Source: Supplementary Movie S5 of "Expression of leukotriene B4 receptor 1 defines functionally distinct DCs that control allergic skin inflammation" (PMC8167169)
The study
The authors sort mouse dendritic cells (DCs) by how much BLT1, a chemotactic receptor for the lipid leukotriene B4, they carry on their surface (BLT1-hi and BLT1-lo), and compare the migration and immune functions of the two groups, including in allergic skin inflammation.

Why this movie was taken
It is part of an in vivo migration test. Sorted BLT1-hi DCs were dyed with CMFDA (green) and BLT1-lo DCs with CMTPX (red), mixed 1:1 (1 million of each) and injected into the footpad of naive mice. After 24 h the popliteal lymph node was removed, kept in oxygenated medium at 37 °C and imaged by two-photon microscopy (20x water objective, 840 nm excitation). Single panel. The printed clock runs from 0 to 36 min 30 s; about 74 distinct frames, so about 30 s apart if evenly spaced. Scale bar 30 µm.

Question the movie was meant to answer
After injection into the footpad, are DCs of each group found in the popliteal lymph node, in what relative numbers, and how do they behave there?

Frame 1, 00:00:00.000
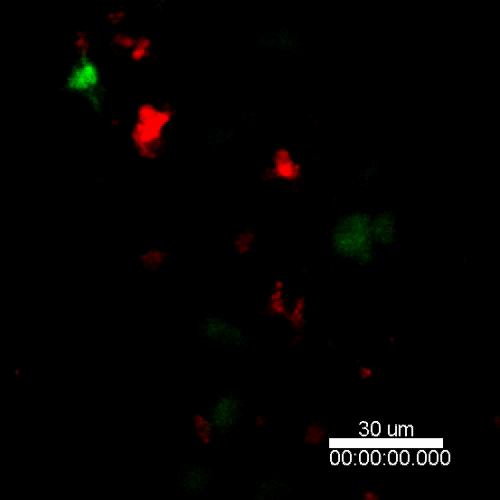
Dendritic cells loaded with antigen normally leave peripheral tissue by crawling into lymphatic vessels, guided largely by CCR7 and its ligands CCL19 and CCL21. They then enter the draining lymph node, where they extend and retract processes while scanning T cells. This experiment asks whether the level of BLT1, the leukotriene B4 receptor, marks DCs that differ in completing that journey, using a 1:1 footpad mix and the popliteal node 24 h later. The unlabelled lymphocytes and stroma that fill the node are invisible here.

Both groups have dye-positive material in the node. Two strongly CMTPX-labelled BLT1-lo cells, about 8–14 µm long, have lobed, irregular outlines, and one bright CMFDA-labelled BLT1-hi cell has thin processes, a shape consistent with living DCs. Several dimmer, blurred CMFDA bodies are probably BLT1-hi cells deeper in the tissue or with less dye, though autofluorescence is possible. Many CMTPX signals are only a few micrometres across and clustered; these could be cell fragments, dye taken up by resident phagocytes, or parts of cells crossing the focal plane. Counting every spot would therefore overstate BLT1-lo arrivals, and one field cannot settle the ratio. Motility cannot yet be judged.

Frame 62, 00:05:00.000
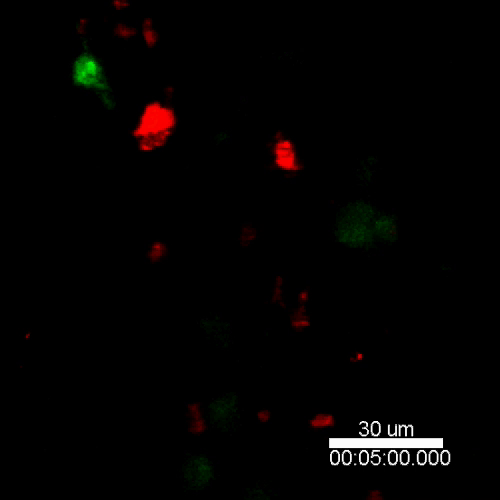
Over these five minutes the bright DCs of both groups stay in place and change shape instead of crawling. Nearly all the labelled bodies shift together by about 1–3 µm, which is better explained by drift of the explanted node than by chemotaxis. Against that shift, the larger BLT1-lo cell remodels its edge: its lobes merge into a broader body, and a thin projection appears by about 1.5 min, then fades and is only faintly visible at 5 min. The BLT1-hi cell keeps a process about 5–9 µm long that angles slightly toward this neighbour, without visible contact.

Such reshaping suggests living cells with active actin turnover. In other lymph-node imaging, settled DCs probe passing T cells this way, but here the T cells are unlabelled, so scanning is a guess. Most of the small CMTPX bodies also hold their places while varying in brightness, probably as they pass through focus, so their identity remains open. Neither group yet shows a motility advantage.

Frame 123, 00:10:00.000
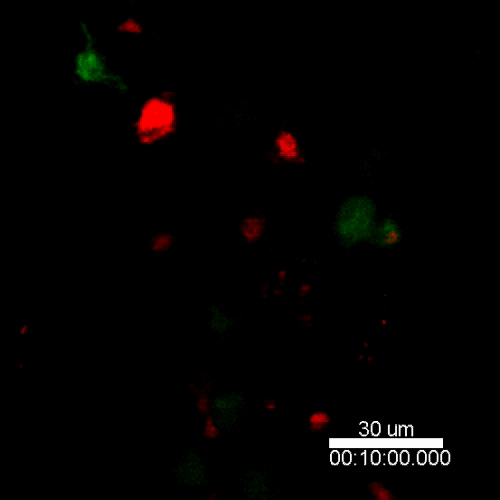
The BLT1-hi DC keeps its body anchored while it swings a process, which fits a settled DC sampling its surroundings. Its body moves only about 1–2 µm, much like its neighbours, so drift still accounts for most displacement. Meanwhile the arm on the side of the BLT1-lo neighbour, about 8–9 µm long, turns by a further 20° or so, passing the neighbour's direction without visible contact. The turn is gradual, so active repositioning is likely, although a changing section of a curved arm could contribute. The opposite process becomes distinct, about 7–8 µm long. The larger BLT1-lo cell pushes out a blunt lobe around 6.5 min, then withdraws it and becomes more compact, again without crawling.

A faint CMTPX body grows to about 6 µm with a dimmer centre after 8 min, probably a cell entering focus; some small signals are therefore likely partial views of cells. CMTPX also persists at the edge of the smaller dim CMFDA body from about 6 min and is clearest now. The much brighter BLT1-hi cell shows almost none, so leakage of CMFDA light is unlikely; uptake of BLT1-lo material, contact or overlap in depth could each explain it.

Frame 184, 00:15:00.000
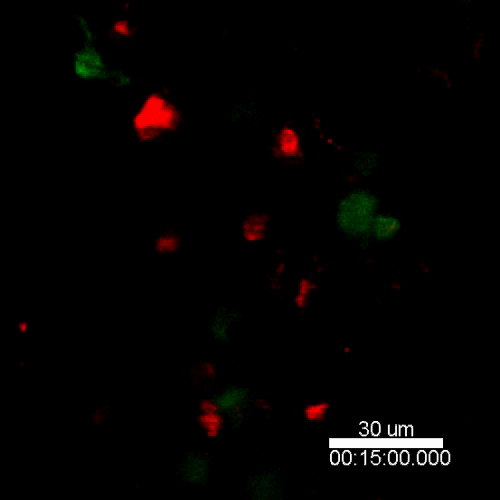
Labelled DCs of both groups remain anchored, and the larger BLT1-lo cell continues to turn over its edge. From a compact oval at 10 min it spreads at its base by 11.5 min, then becomes angular with three blunt lobes from about 12 min, while its centre barely moves. This fits local actin-driven protrusion without net crawling. The BLT1-hi cell retains both processes, but the neighbour-side arm swings about 10° further, past the BLT1-lo cell's direction, so the arms persist while changing orientation. Most bodies still share a drift of under 2 µm.

Several CMTPX bodies brighten towards 14 min. Scattered signals give way to an elongated body about 7 µm long, and the pieces beside a dim CMFDA body become a larger, lobed one. A dotted CMTPX line also appears beside the smaller BLT1-lo cell from about 13.5 min, perhaps a thin process or aligned fragments. Slow focal drift probably reveals more of existing cells, although cell extension is possible; new arrivals are not shown. CMTPX within the smaller CMFDA body's outline persists to 14 min, then nearly fades by 15 min, leaving uptake unproven. Neither group shows a clear motility advantage.

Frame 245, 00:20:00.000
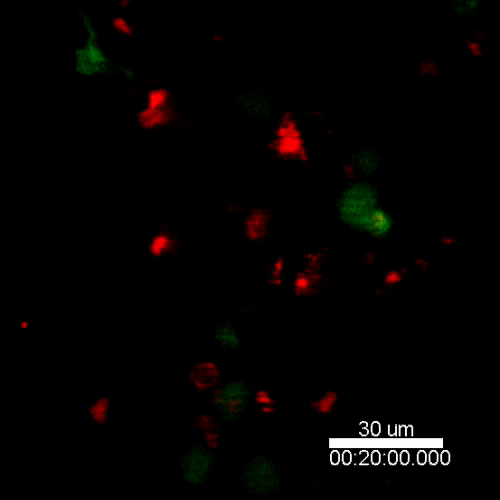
The two strongly labelled BLT1-lo cells change in different ways, and only one of them changes steadily. The larger drops abruptly to about half its area at 16 min and is nearly back 30 s later, then alternates between fuller and thin, concave shapes at 18.5–20 min. Such quick reversals within one outline suggest a shifting section of the cell more than real contraction. Small CMTPX pieces beside it from about 16–17 min may be its process tips. The smaller cell lengthens gradually from about 9 to 13 µm between 15.5 and 20 min around a nearly stationary base, which fits either protrusion or a slow focus change. The BLT1-hi cell keeps one process while its other arm dims, without crawling.

In the CMFDA pair, the smaller body moves about 1.5 µm closer to its larger neighbour. CMTPX reappears inside its outline by 19 min and shifts with it, which strengthens the case for physical association; uptake remains possible, but attached material or overlap in depth could also explain it.

A CMTPX ring about 7 µm wide, seen from 15.5 min, suggests a cell section with a dye-poor nucleus or vacuole. Scattered bodies of both labels brighten, so focal drift probably contributes, and added spots are not evidence of new arrivals.

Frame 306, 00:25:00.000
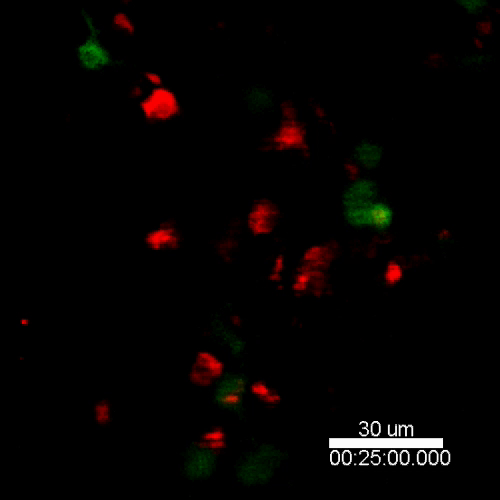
The labelled DCs of both groups stay settled, while the view of their edges keeps changing. The larger BLT1-lo cell is a tall, then broad body up to 22.5 min; at 23, 24 and 24.5 min it falls to about half that area with a dim base, yet at 23.5 and 25 min it is full and angular. These 30 s reversals point to changing depth more than to actin-driven spreading. Small CMTPX pieces above and beside it, seen on and off earlier, are clear from 20.5 min and keep their places, so they may be process tips joined out of focus. The BLT1-hi cell's dimmed arm is clearer at 21.5–23 min and points toward them, but no contact is visible and it fades again. The smaller BLT1-lo cell's extension shortens and its base widens by 23 min.

CMTPX stays within the smaller CMFDA body of the pair throughout. From about 24 min it also appears inside a dim CMFDA body in the lower cluster, a second case of association that does not prove uptake. Elsewhere, a ring fills in and a fragmented cluster becomes a lobed body, while another CMTPX body breaks up and vanishes by 25 min. Spot counts remain unreliable.

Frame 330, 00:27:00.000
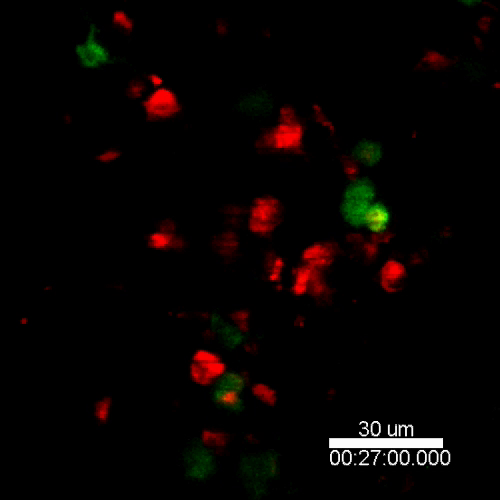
The labelled DCs remain settled, and most of this interval's apparent turnover comes from a brief change in sampled depth. At 26.5 min the larger BLT1-lo cell abruptly nearly doubles in area and a BLT1-lo cell near the CMFDA pair almost vanishes. At the same moment the CMTPX body that had broken up and gone by 25 min returns, branched and within about 2 µm of its old place. By 27 min the first two are largely back and the third has gone, too fast and coordinated for crawling. The BLT1-hi cell's second arm, about 9 µm long, is clear only during that excursion, so its earlier dimming was probably loss of focus rather than retraction. Some of the early BLT1-lo reshaping may likewise be different sections of one cell.

CMTPX stays inside the smaller CMFDA body of the pair, and inside the dim CMFDA body in the lower cluster, through the excursion. This favours signal within or tightly attached to these bodies; phagocytosed material is possible. Many CMTPX bodies are brighter at 27 min, which does not demonstrate arrivals.

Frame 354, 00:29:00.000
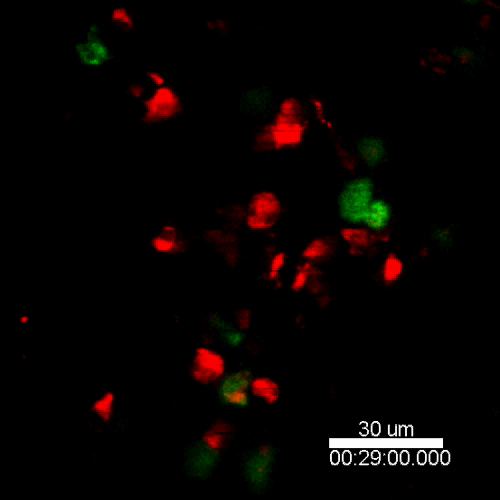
Labelled DCs of both groups remain settled, while the sampled depth keeps fluctuating. The larger BLT1-lo cell dims to a partial section at 27.5 and 28.5 min but recovers at 28 and 29 min, too reversible for contraction and spreading. The smaller, central BLT1-lo cell jumps from about 55 to 85 µm² in the last 30 s, so which of the two looks larger depends on the section. The BLT1-hi cell's second arm is again visible at 27.5 min, supporting the view that it persists out of focus.

The CMTPX dots that have lain beside the central BLT1-lo cell since about 13.5 min become a nearly continuous strand by 28.5 min, spanning about 20 µm to a CMTPX body beside the small CMFDA body near the pair. Persistence along one path favours a long BLT1-lo process over loose fragments, though its parent cell is not identifiable. Below the pair, scattered CMTPX becomes a coherent, dim-centred body from 28 min, perhaps a cell coming into focus.

CMTPX also shows within the small CMFDA body near the pair. It nearly vanishes from the pair's smaller body at 29 min after being clear at 28.5 min, but a single weak section says little. It persists in the lower CMFDA body, where uptake remains possible.

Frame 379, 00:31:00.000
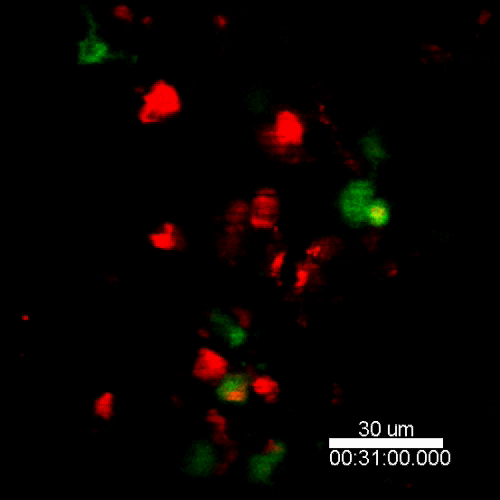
The DCs of both groups stay settled, and the largest change, between 30.5 and 31 min, again looks like a jump in sampled depth. In that one step the larger BLT1-lo cell, which had shrunk to a small section with separate pieces above and beside it, becomes a broad body about 11 µm wide, while the BLT1-lo cell near the CMFDA pair almost vanishes. The BLT1-hi cell shows both arms together, each several micrometres long. This repeats the 26.5 min pattern, so those arms probably persist at a slightly different depth.

A second BLT1-hi process also comes into view: a thin CMFDA bridge, traceable faintly from about 28.5 min and clear by 30 min, joins the small CMFDA body to the pair. It may be a dendrite from either side, or a chance overlap, but it shows that these rounded BLT1-hi bodies can carry processes too faint to see earlier.

CMTPX returns to the pair's smaller CMFDA body by 29.5 min and stays through 31 min, so its one-frame loss at 29 min was transient. It also persists in the lower CMFDA body; internalised BLT1-lo material is possible in both, but unproven. The beaded strand breaks into faint spots from 30.5 min, which could reflect lost focus or fragmentation. Neither group shows directed crawling.

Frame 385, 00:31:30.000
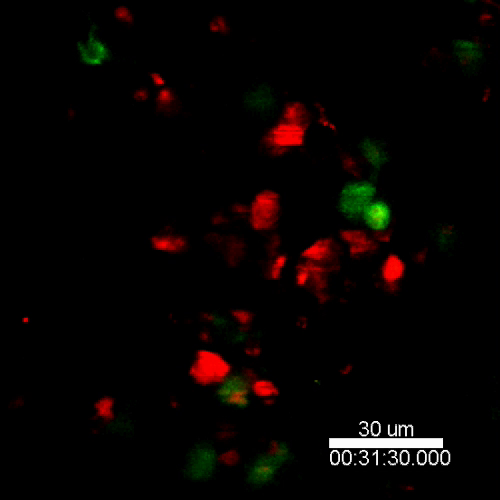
The DCs of both groups remain settled, and the sampled depth has probably swung back, reversing the 31 min jump. Within 30 s the larger BLT1-lo cell goes from a broad body to separate pieces about 3–5 µm across, the same arrangement seen at 30.5 min, while the BLT1-lo cell near the CMFDA pair returns at full brightness. One cell disintegrating as another arrives is a poor explanation; the pieces are more likely lobes or process tips of one branched cell, cut at a different level. That favours a process tip over a fragment for the small pieces noted beside it earlier. The BLT1-hi cell again loses its second arm and shows a dim centre, perhaps a nucleus or vacuole.

Dim CMFDA bodies at the edges of the field and beside a lower BLT1-lo cell, faint or lost at 31 min, also return, so a single section can undercount BLT1-hi cells too. The thin CMFDA bridge between the small body and the pair persists. CMTPX weakens in the pair's smaller CMFDA body but persists in the lower one, leaving uptake unproven.

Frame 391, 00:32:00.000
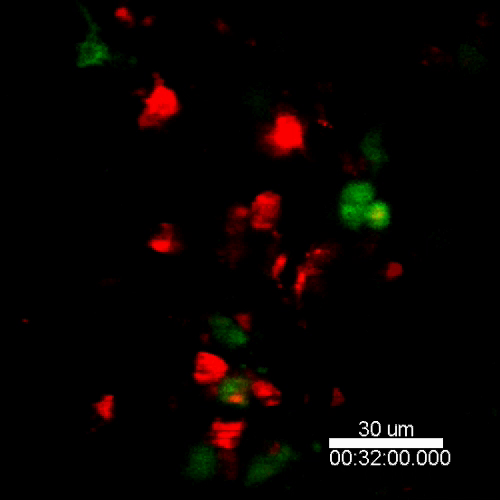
The labelled DCs of both groups remain settled, and the sampled depth has probably jumped back to the level seen at 26.5 and 31 min. The larger BLT1-lo cell's three pieces are replaced by one body about 11 µm wide with a short upper projection, covering the area they occupied. This strengthens the reading that they were parts of one branched cell. The BLT1-hi cell again shows a long upper process and, faintly, its second arm, while the BLT1-lo cell beneath the CMFDA pair nearly vanishes.

The pair's larger CMFDA body now has a cleft, so my "pair" may be three BLT1-hi cells, or one may be lobed; 30 s of section change cannot show division. An oval CMFDA body and a striped CMTPX body appear in the lower cluster, more likely revealed than newly arrived. CMTPX persists in the pair's smaller CMFDA body and the lower one, supporting association but not proving uptake.

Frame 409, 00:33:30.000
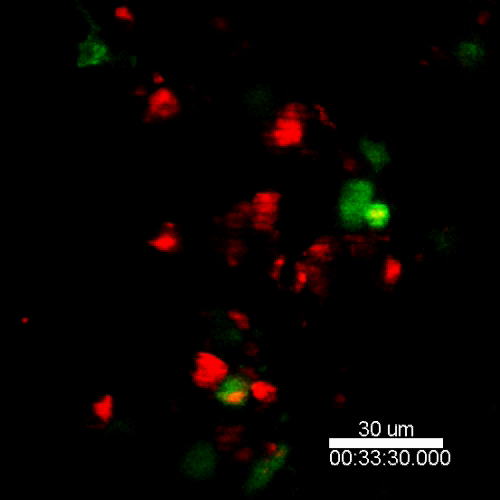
The labelled DCs of both groups remain settled, and fine CMTPX-labelled structures that had vanished come back. The beaded strand between the central BLT1-lo cell and the small CMFDA body near the pair is again nearly continuous at 32.5 and 33 min, about 17 µm long. Its return along the same path favours lost focus over the fragmentation I considered, and probably a lasting process, though its parent cell is still unclear.

At 33.5 min a BLT1-lo body and a CMFDA body in the lower cluster fade together while another CMFDA body brightens, so depth probably shifts again; striped cell outlines suggest the explant also moves during scanning. The larger BLT1-lo cell shrinks to a dim-centred section with a separate tip.

The cleft in the pair's larger CMFDA body is lost by 33.5 min, so one lobed cell or two overlapping cells remain possible. CMTPX persists in the smaller one and keeps its place low in the lower-cluster CMFDA body, consistent with internalised or tightly attached material.

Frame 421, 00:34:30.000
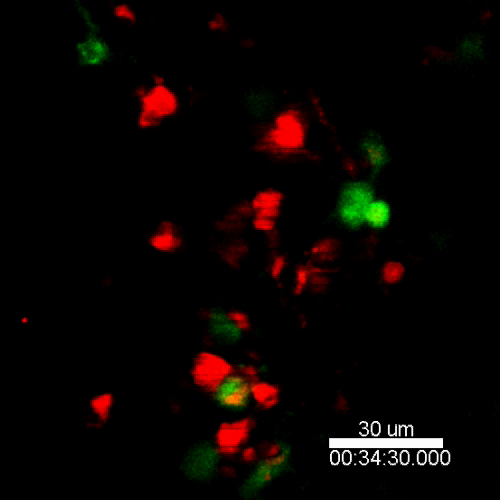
The labelled DCs of both groups remain settled, and sections through them keep changing. In the lower cluster, the BLT1-lo body that faded to stripes at 33.5 min refills through 34 min into a solid cell about 9–10 µm wide by 34.5 min, in the place where it was solid at 32–33 min. A dim CMFDA body above that cluster also returns, while the BLT1-lo wedge beneath the pair appears at 34 min and nearly vanishes again. Shifting depth explains this better than arrival and departure.

The lowest CMFDA body in that cluster is now long and narrow, about 18 by 6 µm, after being a broad blob about 12 µm long at 27 min. Its change has been gradual over several minutes, so a BLT1-hi cell spreading along its surroundings is possible, although slow depth drift could also expose an elongated cell.

The larger BLT1-lo cell fills its dim centre and regains a lower lobe. Its separate tip joins the body at 34 min, direct support that the tip is a process of this cell.

CMTPX fades from the pair's smaller CMFDA body but is again clear in the small CMFDA body above it, where it has come and gone since 27 min. It persists in the lower-cluster body, now also along one edge. Uptake or material at the surface would fit, so internalisation remains unproven.

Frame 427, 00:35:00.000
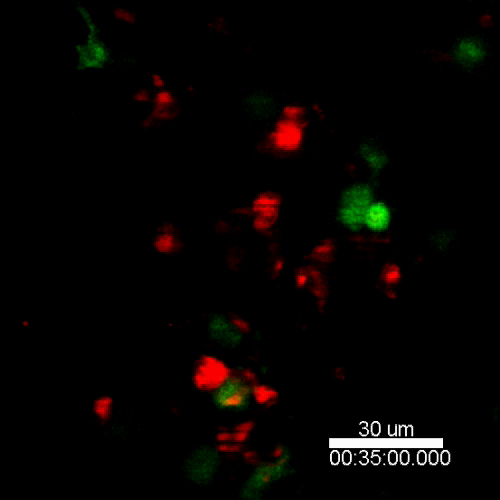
The labelled DCs of both groups remain settled, and the sampled section has probably shifted again, since cells far apart change in opposite ways within 30 s. The larger BLT1-lo cell goes from a filled body about 11 µm wide to a small bright cap, a dim base and separate tips, all within its former outline. The lower-cluster BLT1-lo cell that had just refilled breaks into horizontal stripes, as tissue moving during the scan would produce. Meanwhile a distant CMFDA body brightens in place, and the BLT1-hi cell keeps its long process, about 10 µm, pointing away from the BLT1-lo cell. Arrival, retraction or disintegration would not readily explain this combination.

The central BLT1-lo cell loses its dim lower skirt and shows a distinct upper lobe; protrusion could contribute. The lowest CMFDA body in the cluster stays elongated, about 18 µm long, so its shape is not a one-frame effect.

CMTPX drops out of the small CMFDA body above the pair in this section. Because it has repeatedly returned there after similar drops, the loss is more likely a matter of depth than of departure. It stays low within the lower-cluster CMFDA body, where internalised or tightly attached material remains possible.

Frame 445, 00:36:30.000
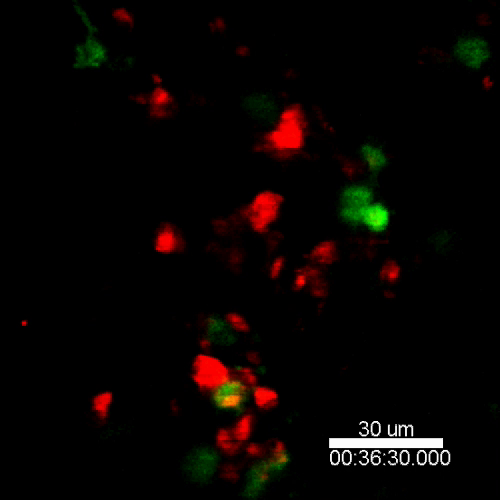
The labelled DCs of both groups end the recording still settled, with their sampled sections changing more than their positions. At 36 min the larger BLT1-lo cell beside the BLT1-hi cell fills out to about 11 µm wide, then returns to a small cap 30 s later, again probably a depth shift. The striped lower-cluster BLT1-lo cell becomes joined lobes, supporting scan motion over disintegration. The BLT1-hi cell keeps its long process throughout, the lowest CMFDA body remains elongated, and the thin bridge from the small CMFDA body to the pair is still there, so several BLT1-hi bodies have DC-like shapes.

CMTPX reappears in the small CMFDA body above the pair at 36 min and remains at 36.5 min. It stays bright low in the lower-cluster CMFDA body, and is now also strong along part of the elongated one. Uptake by BLT1-hi DCs is possible, but tight attachment or overlap in depth would look similar.

Both groups therefore have labelled material in the node. About eight to ten cell-sized bodies carry CMFDA and somewhat more carry CMTPX, roughly 8–18 depending on how dim, small or touching pieces are counted. This unstable section establishes neither an excess of either group nor a motility difference; any homing advantage would need whole-node counts.

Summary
Dendritic cells leaving peripheral tissue normally reach the draining node through lymphatics, largely by CCR7 guidance, then probe T cells with mobile processes. In other work, cultured DCs injected into the footpad were found clustered with T cells in the popliteal T-cell area at 24 h [PMC7259537]. T cells and lymphatics are unlabelled here, so the movie shows only dyed cells a day after injection.

BLT1-hi and BLT1-lo material share the node throughout. From 0 to 20 min, the bright bodies shift together by about 5–7 µm, best explained by tissue drift, while individual cells largely keep their neighbours. The bright BLT1-hi cell keeps slender arms and swings one of them by nearly 50° over the first 15 min, passing the direction of its BLT1-lo neighbour without visible contact. Because the swing is gradual, it is the best evidence for living, probing DCs. From about 16 min, and most clearly at 26.5 and 31–32 min, distant cells change abruptly and reversibly, so the sampled depth fluctuates and much of the BLT1-lo "remodelling" was probably different sections of the same cells. The area showing CMTPX about triples and that showing CMFDA more than doubles by the end, mainly because cells become more complete in place; they are more likely revealed than newly arrived.

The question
The movie answers this partly. It supports the presence of both groups in the node, from 0 min and more fully at 29, 33.5 and 36.5 min. The last frame contains about eight to ten cell-sized CMFDA bodies and roughly 8–18 CMTPX ones, depending on how pieces are counted. BLT1-lo bodies are often brighter, but dye, depth and fragments affect that, so neither group's excess is established.

Neither group shows sustained directed crawling in 36.5 min. Both contain settled cells with changing outlines; a modest motility difference could be missed. Failure to crawl after arrival also says little about homing. Whole-node counts corrected for input and viability, with dyes swapped, are needed for relative homing.

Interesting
First, CMTPX lies within several CMFDA outlines: the pair's smaller body from about 6 min with brief losses, the lower-cluster body from about 24 min, and the small body near the pair on and off from 27 min. The brightest CMFDA cell shows almost none, so leakage between channels is unlikely. BLT1-hi DCs might take up BLT1-lo material, or the two might be tightly attached. I am moderately confident of association, but not of uptake. Fine z-stacks with a membrane marker, single-dye controls and uptake inhibitors would test this.

Second, many CMFDA bodies look rounded and diffuse at first, but several later show DC-like shapes. A thin bridge joins the small body to the pair from about 28.5 min, and the lowest CMFDA body goes from a blob about 12 µm long at 27 min to a band about 18 µm long by 34 min. The early roundness may therefore reflect depth or dim dye more than a less spread BLT1-hi cell, and the elongation could be real spreading; confidence is low to moderate. Dye swaps, viability staining and depth-matched 3D shape measurements would help.

Third, both labels occur close together in the lower cluster at 29–36.5 min. They may share a stromal or T-cell niche, but chance proximity is possible; confidence is low. Staining for fibroblastic reticular cells, CCL21 and T cells, with spatial randomisation across several nodes, could distinguish these.

